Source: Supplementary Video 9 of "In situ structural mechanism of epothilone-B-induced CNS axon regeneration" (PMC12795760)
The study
The authors grow thalamus neurons from embryonic day 15.5 CD-1 mice in culture, cut some axons with a fine glass needle, and use light and cryo-electron microscopy to study how axons respond to injury and to epothilone B (EpoB), a microtubule-stabilizing drug.

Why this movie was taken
It tests whether a motor protein affects tubulin movement inside axons. Monastrol inhibits the motor kinesin-5. Green is Tubulin Tracker, a live dye for assembled tubulin. Two panels, both with EpoB: top, EpoB(+)Monas(-), without monastrol; bottom, EpoB(+)Monas(+), with monastrol. The matching figure data are from uncut axons, and no cut site is marked here. The doses and the direction of the cell body are not stated for this movie. The methods give 30 s between images for this dye; the printed clock runs from 0 to 570 s. Scale bar 10 µm.

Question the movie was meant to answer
Does labelled tubulin move along EpoB-treated axons, and does its movement differ when kinesin-5 is inhibited?

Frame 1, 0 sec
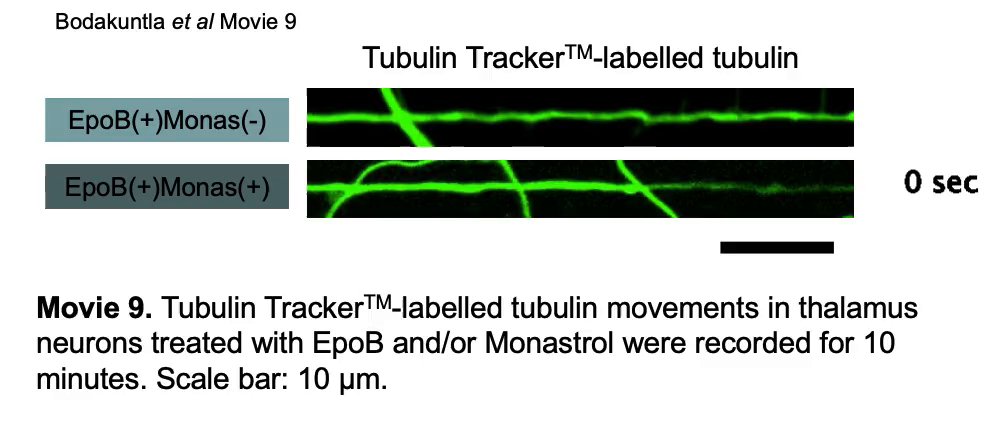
These are stretches of axon, each about 50 µm long, from cultured thalamic neurons. Their core is a bundle of overlapping microtubules, which serves as both scaffold and transport track. In axons generally, microtubules point mostly plus-end-out; tubulin is made largely in the cell body and carried outward slowly, while motors can slide short polymers. Kinesin-5 is a four-headed motor that crosslinks neighbouring microtubules; work in other neurons suggests it often restrains sliding, though it can also push antiparallel filaments apart. EpoB stabilizes polymer, so tubulin redistribution here could reflect moving microtubules, new assembly or both. Monastrol tests whether kinesin-5 contributes.

At the start, the axon without monastrol holds assembled tubulin along its whole length, with modest brighter stretches and faint, thin side processes. With monastrol, labelling is strong up to a crossing neurite, then falls abruptly to a weak, patchy strand with a small local enrichment. That strand may contain fewer microtubules, or several bundled neurites may part at the crossing. Because the two axons already differ, this step cannot be attributed to monastrol. Tubulin Tracker dyes are typically taxane-based and may compete with EpoB for its site, so brightness is an imperfect measure of polymer. Movement cannot be judged yet.

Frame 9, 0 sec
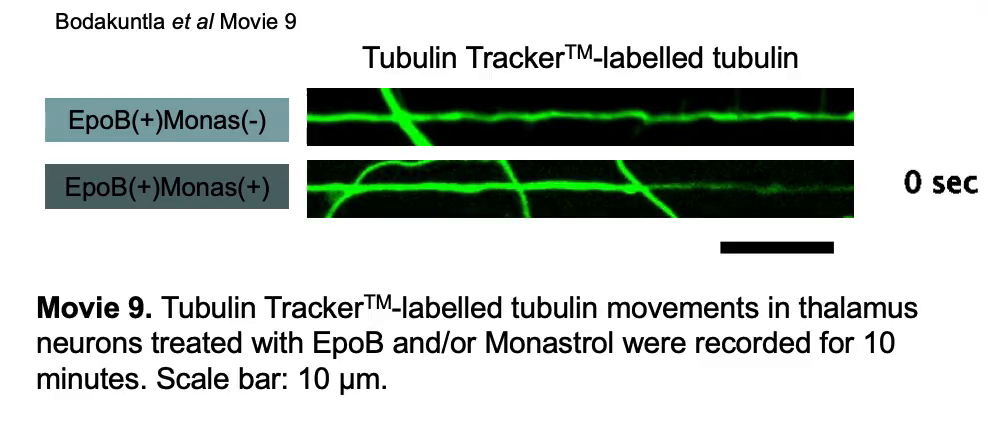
Neither axon has had time to change. The clock still reads 0 s, so this is the same moment held on screen, and the matching tubulin pattern is not evidence that EpoB or monastrol has immobilized the microtubules. The slight overall shift in signal affects both axons and the crossing neurites together, so it is not a change in polymer.

The brighter stretches in the axon without monastrol and the small enrichment on the weak strand with monastrol remain the starting landmarks. In other axons, bulk tubulin advances at roughly 0.2-1 mm per day, which would be only about 1-7 µm over this recording. Short microtubules carried by fast motors, at around 1 µm/s, could cross much of the field between two 30 s images. Slow, steady displacement should therefore be easier to follow here than rapid, intermittent transport.

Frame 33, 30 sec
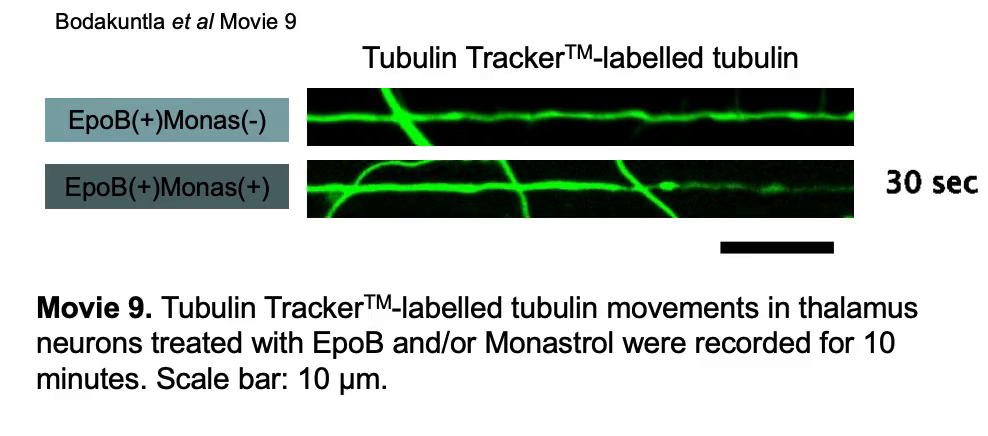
In the monastrol-treated axon, assembled tubulin has begun to move past the crossing neurite. A compact, bright packet about 2 µm long now sits on the weak strand just beyond it, while the last 1-2 µm of heavily labelled axon before the crossing has thinned. The label lost there roughly matches the label gained in the packet, which suggests that polymer slid across rather than being newly built, although one interval cannot prove it. Microtubule growth alone could cover a few micrometres in 30 s, but would more likely extend a continuous faint strand than leave a bright packet. The net advance of roughly 2-3 µm averages near 0.1 µm/s, much faster than bulk slow transport; a fast motor that paused could give the same average. A moving swelling that carries or buckles microtubules remains possible. I will call this direction outward, meaning only away from the heavily labelled axon, because the side of the cell body is not known.

The older enrichment farther along has brightened but barely shifted. Without monastrol, the brighter stretches hardly move. Weaker kinesin-5 restraint could explain the contrast, but this is one event in one axon. The packet also favours a continuous axon over neurites parting at the crossing.

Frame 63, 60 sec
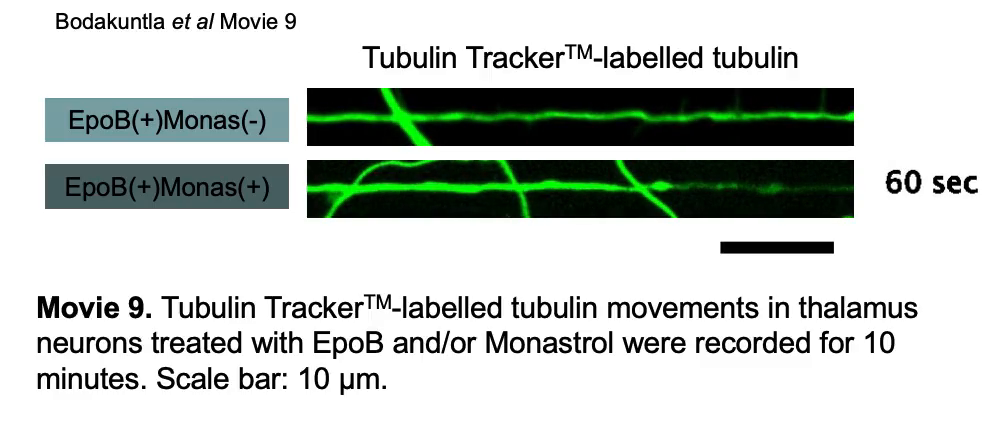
In the monastrol-treated axon, the tubulin packet has stopped advancing and slipped back about 0.6 µm toward the crossing neurite. That neurite stayed put, so stage drift is unlikely. The packet is slightly longer, and the heavily labelled axon behind the crossing still narrows toward it. Continuous one-way transport would have carried the packet onward. A packet that pauses or reverses instead suggests polymer tethered to the surrounding bundle, perhaps by crosslinks, or pulled by opposing motors. Elastic recoil or a shifting swelling would look similar. The older enrichment is dimmer and more diffuse, with at most a slight shift the same way, so its earlier brightening should not be read as lasting polymer gain.

Without monastrol, the main brighter stretches hold position and a small spot appears at the base of one side process, too weak to call transport. The earlier 0.1 µm/s was therefore one step, not a sustained speed, and this interval adds no support for faster forward movement when kinesin-5 is inhibited.

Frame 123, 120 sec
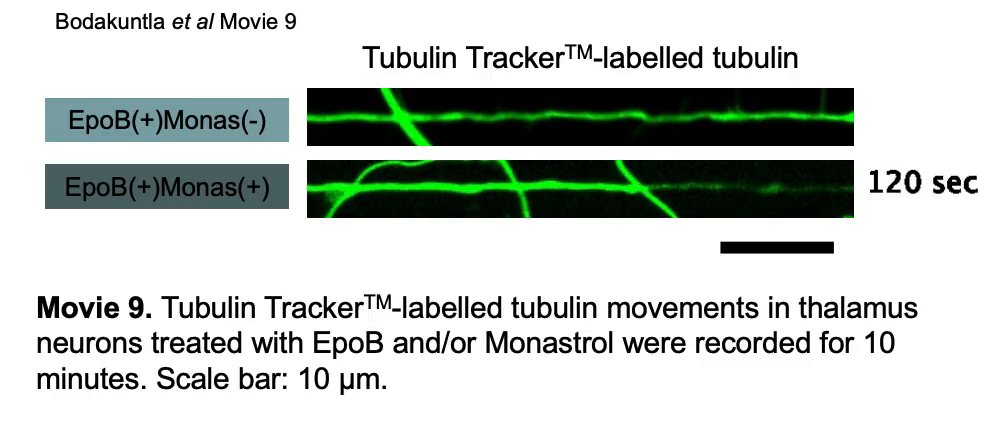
In the monastrol-treated axon, the tubulin packet has gone back to where it came from. Within 30 s it left the weak strand, and the heavily labelled axon is again thick and continuous up to the crossing neurite, where it had been pinched. The return covered at least 2 µm, roughly 0.07 µm/s, close to the speed of the outward step. Because the axon behind refilled as the packet vanished, polymer probably slid back rather than disassembled, which EpoB should oppose anyway. Opposing motors, perhaps dynein against a kinesin, or recoil of a tethered bundle could drive this; the movie does not show which.

The weak strand gained no lasting tubulin, and its older enrichment stayed put. My earlier inference of one continuous axon is now weaker, since a separate neurite tip probing along the strand could also extend and retract this way. Without monastrol, the bright stretches still hold position.

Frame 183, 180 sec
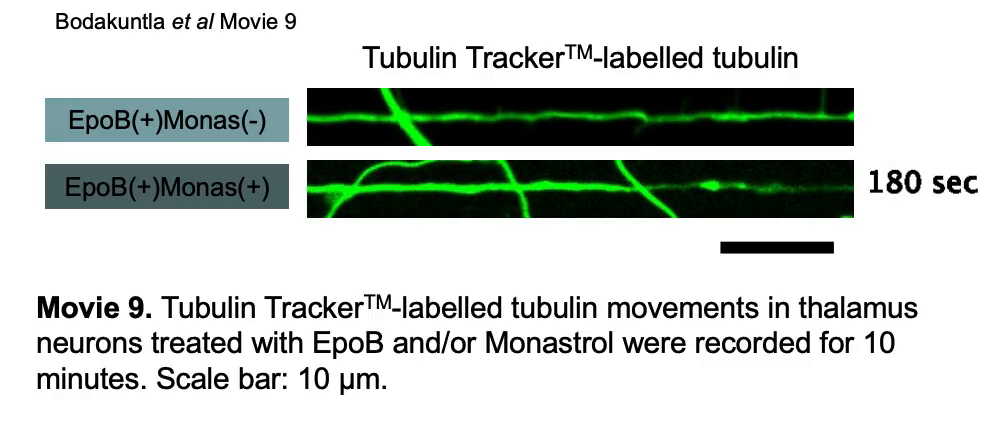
In the monastrol-treated axon, a tubulin packet now stands well clear of the heavily labelled region. By 150 s labelled tubulin had bulged just past the crossing neurite, and a small separate spot lay about 5.5 µm beyond it. By 180 s a compact packet lies about 6 µm beyond, with only weak strand between, and the axon just before the crossing is thinner than at 120 s. If the packet is the bulge, it moved 5-6 µm in 30 s, nearly 0.2 µm/s and faster than the first excursion, and the small spot ran about 3 µm ahead of it. Alternatively, the small spot hardly moved and polymer arriving from the bulge joined it; 30 s sampling cannot separate these.

Loss behind and gain ahead again favour carried polymer over local assembly. Separation from the bright axon weakens my neurite-tip idea and supports motor-driven sliding along a continuous axon, though a travelling swelling remains possible. The older enrichment, now just ahead, stays put, perhaps anchored. Without monastrol, the bright stretches still hold position. That contrast does not by itself implicate kinesin-5, because in the study's companion recording of an uncut axon with EpoB alone, compact tubulin packets also shuttle, at roughly 0.03-0.1 µm/s in one clear run.

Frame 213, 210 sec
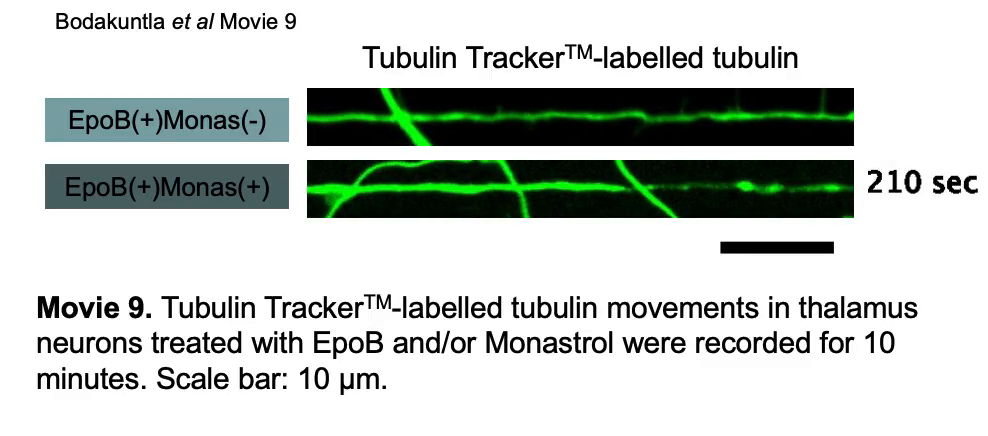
In the monastrol-treated axon, the tubulin packet keeps travelling outward instead of springing back. It advances another 3 µm, to about 9 µm beyond the crossing neurite, with weak strand and one faint spot behind it. Its average speed is now 0.1 µm/s, about half the earlier estimate. Continued movement in one direction makes elastic recoil an unlikely driver of this run and favours motor-driven transport, although a travelling swelling that carries polymer is not excluded.

The packet now sits just behind the older enrichment, which holds position and has nearly doubled in brightness. A new bright spot lies about 5 µm past that enrichment. The small leading spot may have jumped there, about 8 µm at 0.26 µm/s, but the new spot holds about three times as much label, so that spot alone is a poor source. It may instead have moved 3 µm and joined the enrichment, which would explain the brightening, while the new spot came from elsewhere, perhaps from beyond the imaged stretch only 2 µm away. Thirty-second sampling cannot separate these. Uneven speeds would suit pieces that alternately run and stall against a fixed bundle.

Without monastrol, the bright stretches still do not travel. The contrast persists, but remains one axon each.

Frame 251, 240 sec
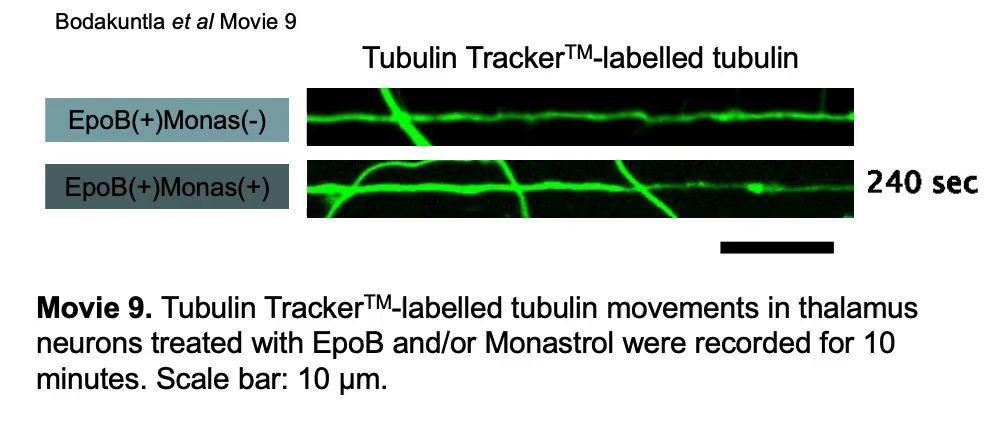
In the monastrol-treated axon, the tubulin packet slows sharply as it meets the older enrichment. It advances only about 1 µm, near 0.03 µm/s, and ends about 10 µm beyond the crossing neurite, with a dimmer tail of label ahead of it where the enrichment had been. The joined structure holds about as much label as the two did separately, so polymer has overlapped rather than been lost. The packet may have run into bundled or crosslinked polymer and stalled, or the enrichment may have slid back and merged with it; the two can no longer be told apart. My suggestion that the enrichment was anchored is therefore weaker.

The leading spot is no longer compact. The far strand is evenly brighter instead, with about twice its 180 s label although less than when the spot was there, so part of that polymer has probably spread along the strand and the rest may have left over the nearby edge of the imaged axon. Behind the packet, a faint patch about 5 µm past the crossing may be a trailing piece.

Without monastrol, the bright stretches reshape slightly but do not travel. Movement with monastrol remains stop-and-go rather than steady.

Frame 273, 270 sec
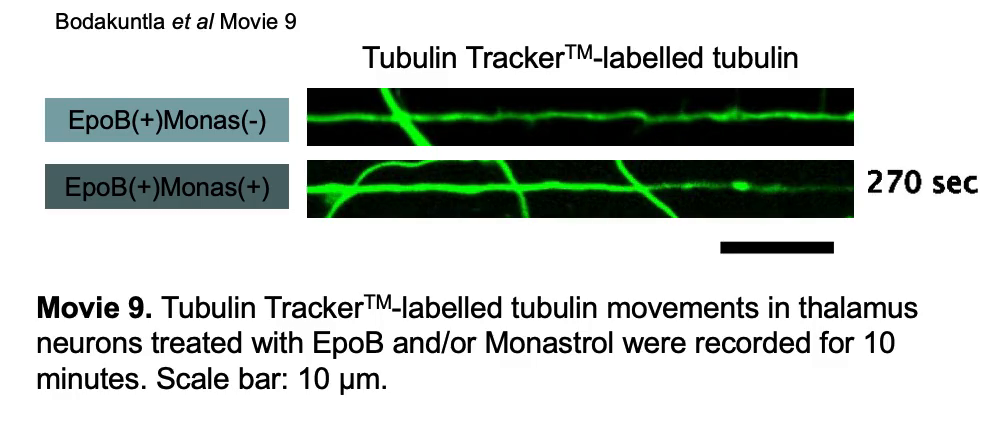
In the monastrol-treated axon, the tubulin packet reverses, sliding about 1.3 µm back toward the crossing neurite at roughly 0.04 µm/s while staying compact. It separates from a diffuse patch that remains where the packet's leading tail was. That patch is therefore probably the older enrichment, which supports its being held in place and argues against my suggestion that it slid back and merged with the packet.

The trailing label may also have shifted slightly backward, and the heavily labelled axon has thickened again up to the crossing, with more label just beyond it. The crossing neurite has not moved, so this is redistribution within the axon. Opposing motors such as kinesin and dynein could cause it, as could recoil of a compressed, crosslinked bundle after the packet met the enrichment.

Without monastrol, one bright stretch dims and spreads near a side process, but none travels. Monastrol-treated tubulin is thus mobile in both directions rather than simply moving outward faster.

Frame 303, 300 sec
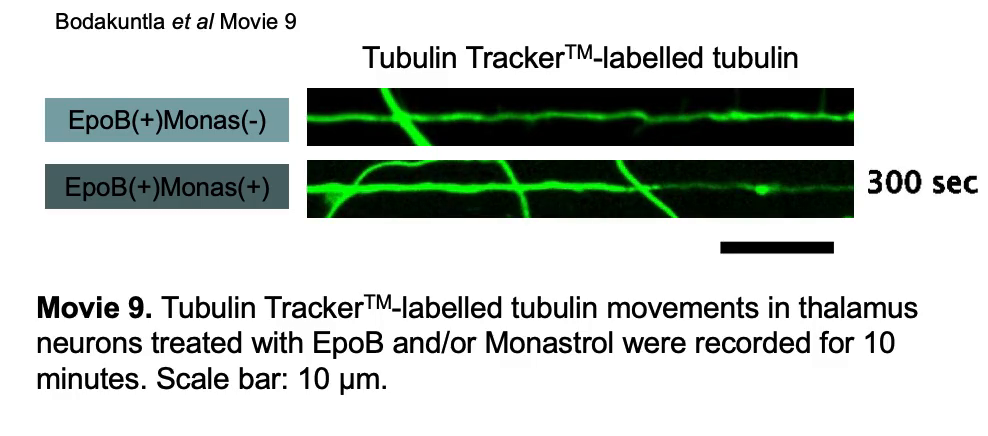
In the monastrol-treated axon, the tubulin packet reverses again. It moves about 2 µm outward, averaging 0.06 µm/s, to roughly 10.5 µm beyond the crossing neurite and back into the older enrichment. This renewed advance means passive recoil alone cannot explain the back-and-forth, and it fits motors pulling in opposition. The packet is now shorter and rounder and sits slightly to one side of the strand, with dim label extending behind and ahead. It may be passing alongside a crosslinked bundle, or polymer may be bunching or buckling in a small swelling.

The trailing patch has vanished and the strand behind is evenly faint. A small spot now sits about 1 µm past the crossing, so some of that polymer may have slid back toward the heavily labelled axon, while the rest may have spread out. The axon just before the crossing has thinned slightly, so it shows no sign of taking up the missing polymer.

Without monastrol, the stretch that had dimmed by the side process is compact again, with no clear net travel, so its dimming was probably local rearrangement rather than lasting loss.

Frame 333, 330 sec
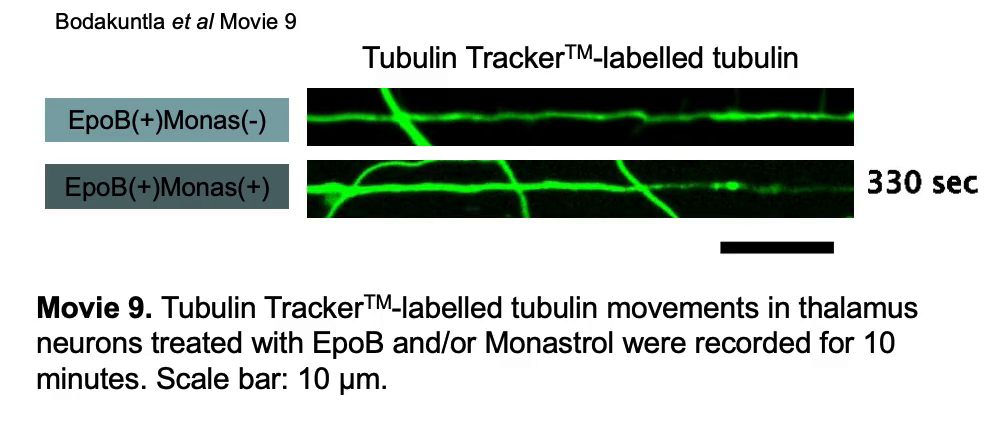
In the monastrol-treated axon, the tubulin packet reverses a second time. It slides about 2.6 µm back toward the crossing neurite, near 0.09 µm/s, and ends about 8 µm beyond it. Despite several minutes of movement, it is about 1 µm behind its 210 s position, so recent transport has been shuttling with little net advance.

A dim, diffuse patch again stays near the older enrichment's site as the packet leaves. This repeat strengthens the view that the enrichment is held in place while the packet moves past or against it. The patch also lies slightly to one side, so the packet's earlier sideways offset probably reflected local axon shape rather than polymer buckling. A smaller spot lies 1.5 µm closer to the crossing, so it leads the retreating packet rather than trailing it. It may be a piece that separated from the packet and slid faster, or label gathered from the strand. Opposing motors remain likely, though elastic recoil could contribute to this return.

Without monastrol, the bright stretches reshape slightly but still do not travel.

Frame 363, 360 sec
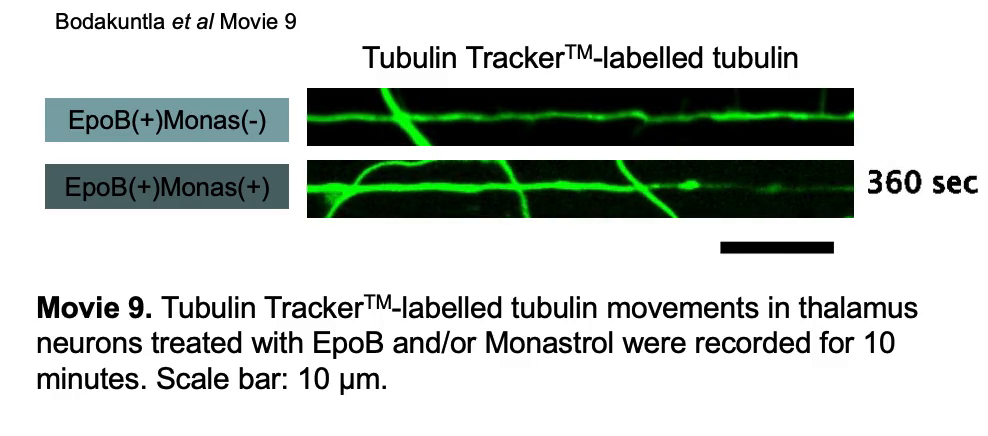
In the monastrol-treated axon, the tubulin packet runs back toward the crossing neurite and undoes much of its outward trip. It slides almost 4 µm, near 0.13 µm/s, and ends about 4 µm beyond the crossing, behind its 180 s position. The small spot on its crossing side is no longer separate, and the packet is slightly longer and holds about as much label as the two did together, so they have probably merged.

This is the second backward step in a row, and it is faster than the first. Recoil from compression against the older enrichment should weaken as the packet moves away, so sustained pulling by a motor now looks likelier. Which motor cannot be read from the direction, because the side of the cell body and the polarity of these microtubules are unknown. A travelling swelling that carries polymer is still possible. The older enrichment stays put with no bright label left beside it, further evidence that it is a separate, held structure.

Without monastrol, the bright stretches even out slightly but do not travel. The contrast between the axons is therefore in mobility, with little net outward transport.

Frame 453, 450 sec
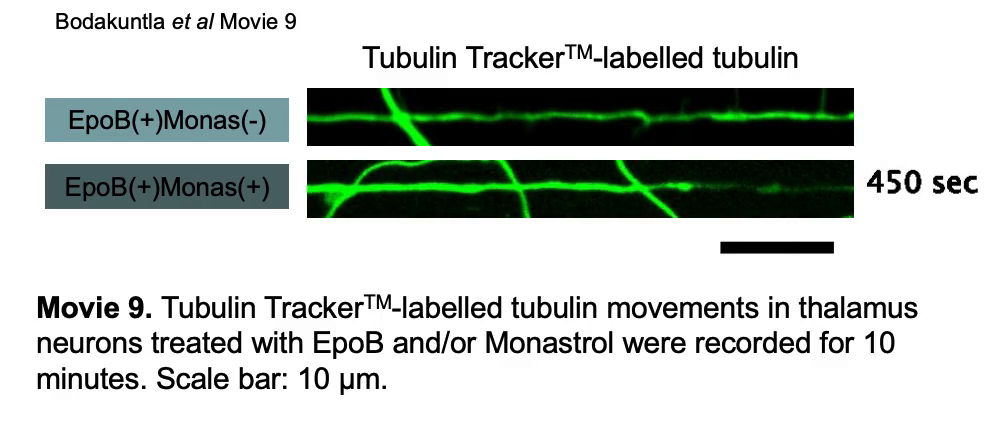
In the monastrol-treated axon, the tubulin packet goes on shuttling and ends nearly where it began. It creeps outward about 0.7 µm and then 1 µm, or 0.02-0.04 µm/s. It then slides back just over 2 µm in 30 s, near 0.07 µm/s, to about 3.5 µm beyond the crossing neurite. This renewed advance weakens my suggestion of a sustained backward pull.

A smaller spot, probably a piece of polymer shed by the packet or by the heavily labelled axon, trails the packet outward by about 2 µm. After the retreat, a band of label joins packet to crossing. The axon before the crossing has thickened too, but it did so gradually, including while the packet crept outward, so refilling is not tied to the packet's return. A mechanical link between packet and bundle is possible but would have to be loose. Opposing motors or elastic tension could move the packet, and a travelling swelling could look similar.

The older enrichment brightens and fades without travelling, so it still appears held. Without monastrol, the bright stretches also stay in place, but at 390 s label fills the base of one side process and persists there. Microtubules may have bent or entered into it, or the axon may have kinked at that point.

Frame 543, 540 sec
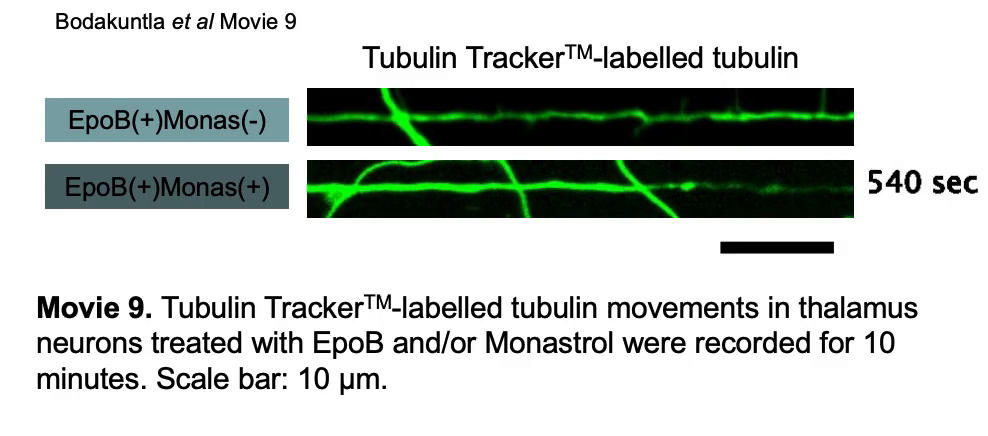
In the monastrol-treated axon, the tubulin packet nearly stalls after minutes of shuttling. It shifts about 0.1 µm, then 0.3 µm outward and about 0.2 µm back, no faster than roughly 0.01 µm/s and barely above measurement error. It stays about 4 µm beyond the crossing neurite and well short of the older enrichment, so a pause does not require collision with that structure. Opposing motors may be in balance, or the packet may have become crosslinked to the local bundle; a swelling that has stopped travelling would look alike.

The band joining packet to crossing quickly breaks up, leaving a rounder packet with a small spot nearly 2 µm behind. Polymer probably slid apart or bunched up rather than disassembled in EpoB. The band thins while the packet hardly moves, and the heavily labelled axon stays nearly as thick before the crossing as it was at 120 s although the packet is still out on the strand. Both make a tight link between packet and bundle unlikely.

The older enrichment holds position, as do the bright stretches without monastrol. For this interval, then, neither axon shows clear transport.

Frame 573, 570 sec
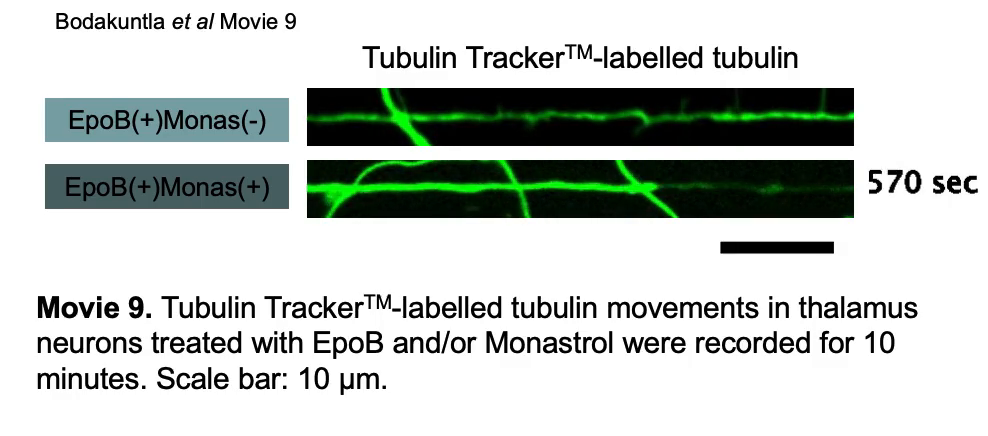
In the monastrol-treated axon, the tubulin packet breaks out of its stall and apparently rejoins the heavily labelled axon. The packet and its trailing spot disappear from the weak strand. A bright bulge now reaches about 1.5 µm past the crossing neurite, and the axon is full right up to the crossing, where it had been only slightly narrower before. If the bulge contains the packet, it slid back roughly 3 µm at about 0.1 µm/s. The label gained around the crossing is close to the label lost with the packet, which favours carried polymer over disassembly, and any crosslinks holding the stalled packet were therefore short-lived. A motor pull or recoil of the bundle could drive the return; a swelling carrying polymer remains possible.

The older enrichment stays put, and without monastrol the bright stretches again only reshape. Over the recording, tubulin moved visibly with kinesin-5 inhibited but gained little net outward distance. So kinesin-5 activity is probably not needed for this movement, assuming the drug worked. Whether inhibition increased movement is unclear: there is one axon per condition, an uncut axon with EpoB alone carries similar shuttling packets in the study's companion recording, and the sparse labelling of the weak strand makes movement easier to see there.

